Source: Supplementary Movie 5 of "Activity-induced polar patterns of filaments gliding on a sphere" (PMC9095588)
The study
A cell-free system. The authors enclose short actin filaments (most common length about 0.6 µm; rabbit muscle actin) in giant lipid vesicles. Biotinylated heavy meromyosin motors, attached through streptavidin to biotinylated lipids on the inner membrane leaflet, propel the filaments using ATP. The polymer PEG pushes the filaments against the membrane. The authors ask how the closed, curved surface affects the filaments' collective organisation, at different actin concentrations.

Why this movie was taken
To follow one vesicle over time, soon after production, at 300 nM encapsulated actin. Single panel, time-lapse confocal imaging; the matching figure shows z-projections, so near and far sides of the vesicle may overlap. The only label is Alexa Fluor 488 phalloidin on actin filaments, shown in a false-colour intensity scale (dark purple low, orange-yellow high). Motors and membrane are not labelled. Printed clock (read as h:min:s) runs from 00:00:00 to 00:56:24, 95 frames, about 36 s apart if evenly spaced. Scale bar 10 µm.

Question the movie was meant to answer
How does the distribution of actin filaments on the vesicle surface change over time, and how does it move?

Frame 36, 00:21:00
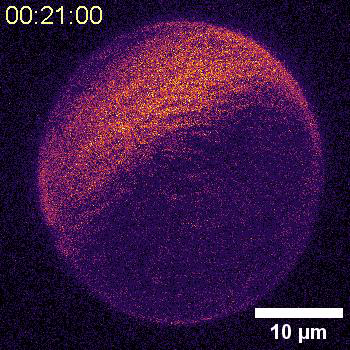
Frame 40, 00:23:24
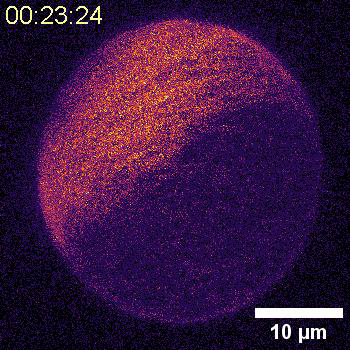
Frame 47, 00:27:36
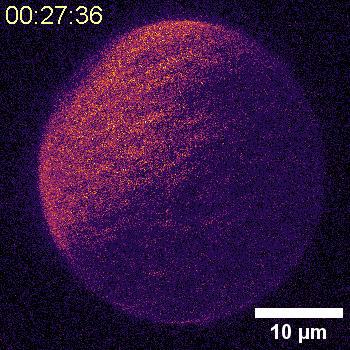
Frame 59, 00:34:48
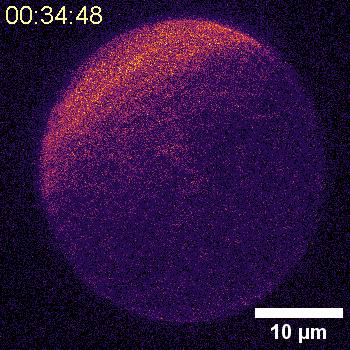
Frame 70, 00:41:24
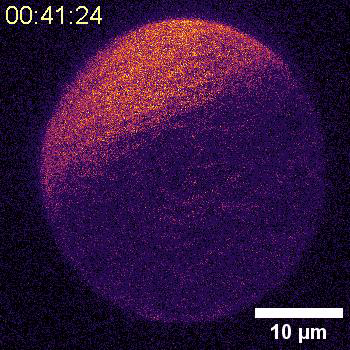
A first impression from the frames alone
The merged stream swings back and forth about a preferred position instead of settling or rotating fully. Seen: after merging, the band's downstream end advances down the opposite flank (about 00:23-00:28), retreats (after about 00:31), advances again (about 00:41-00:51) and retreats (after about 00:54). Its other end loses and regains actin in the opposite sense. The band never leaves this side of the vesicle. Inference: this looks like a slow, bounded oscillation of a vortex axis, with a cycle of roughly 20-25 min, far slower than features carried inside the stream. Free drift or steady precession should eventually move the axis elsewhere, so something may hold it: slight vesicle elongation, contact with the support, uneven motor density, or an off-centre circulating mass that nudges the vesicle. Fewer than two cycles are recorded.

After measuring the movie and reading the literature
Swinging actin band is probably a side-viewed vortex
In one artificial vesicle a band of actin seems to swing back and forth, but most evidence fits a dense patch of filaments travelling one way round a ring seen from its side, with at most a small tilt of the ring left over.

In this single vesicle the actin on one flank advances, retreats, advances and retreats. The first reader proposed that the vortex axis swings about a preferred position. The excursion is real: position along the band and total brightness both vary with a period near 22 min. It rests on little: after merging the bright part crosses the middle at 25.2 and 44.4 min, a single recurrence of 19 min.

Two things could not be tested. Filament motion during the retreats is not resolved at 36 s intervals, and the movie is a projection without its stack. A third test came out neutral: a uniform ring precessing by about 20 degrees reproduces position and brightness as well as a fixed ring carrying a dense patch. The quarter-cycle delay between position and brightness therefore does not choose between them.

Three other results do favour circulation. First, on the near band 4 of 4 bright passes run from upper right to lower left, 2 of them after merging; no bright band runs back. A whole-face profile gave the opposite sign in 1 of 4 time blocks, when other streams were present. Second, the paper's maps of this same vesicle show a closed ring whose hole moves about 8-15 degrees, by eye, between 30 and 40 min, whereas the precession fit needs about 30 degrees. Third, band orientation varies with an amplitude of 5-9 degrees, too little for precession alone, while an imposed 19.5-degree swing was recovered as 17.5.

The time scale is ordinary. At the published 45 nm/s, a 20-23 min turn implies a ring of 8.6-9.9 um radius, common in the paper. The patch's chord speeds, 44-96 nm/s, are mostly higher than this, and the fitted ring radius of about 16 um is too large, so the agreement is rough.

The best explanation, at about 70 %, is an unevenly filled vortex seen edge-on: its dense part crosses the bright near side and returns on the dim far side. The passage behind is inferred, and why the ring is unevenly filled is untested. A wobble of 5-9 degrees may be added to it, or may be an effect of viewing a curved ring. Rolling of the whole vesicle about the ring axis cannot be excluded without membrane marks.

None of the four other movies opened shows a clear bounded swing; Movie 7's band turns about 110 degrees, and Movie 6 has one slow orientation change that could be one. The source paper already reports this vesicle as a circulating vortex. What remains is one unplotted return of its dense part, which circulation would predict.

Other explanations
1. Real axis swing or precession as the main effect (first reader): about 12 %. Fits centroid and brightness equally well; orientation correlates with t (r=-0.58). Against: predicted 30-degree shift and 39-degree orientation range not seen. 2. Mixture, circulation plus a wobble of 5-9 degrees: allowed within the best explanation; a lump on a curved ring could give the same orientation change. 3. Whole-vesicle rolling about the ring axis: about 12 %. Not testable without membrane marks; the reviewers' file mentions GUV rotations, while methylcellulose was added against drift. Rolling would also be rotation, not a swing. 4. Focus, bleaching, scaling: about 6 %; brightness recovers in step with position. Pinning by shape or support: untested; outline about 320 x 296 px; Movie 7's turning shows pinning is not present in that vesicle.

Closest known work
Nearest: PMC9095588 (opened in passages, the source): same vesicle reported as a circulating closed vortex at about 45 nm/s. What is left: the dense part returning once after about 19-23 min, an expected consequence. PMC11631758 (opened in passages): stable F-actin patches recirculating round Toxoplasma, model and imaging; same idea, different system, 5.7 um/s. PMC10039078 (opened in passages): single-wavelength velocity wave in rotating spherical tissues; a velocity wave of cells, not a carried load of filaments.

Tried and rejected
Texture correlation and strip kymographs gave no reliable velocity at 36 s intervals; in a check some windows favoured the opposite direction. The pooled test with 6 time shuffles found motion to the lower left in frames 15-34 (6.3 null sd) and weakly in 37-49 (2.1), and nothing in 51-66 (0.1), 67-84 (0.1) and 86-95 (1.1): 2 of 5 windows, so direction during retreats is untested. The t-position/brightness loop was first taken as evidence of circulation; a check shows that precession makes it too, so it is no longer used to decide. Fixed-axis fits miss s. Intensities come from inverted false colours (mean residue 17 RGB units). Ring position in Fig. 4a was read by eye.

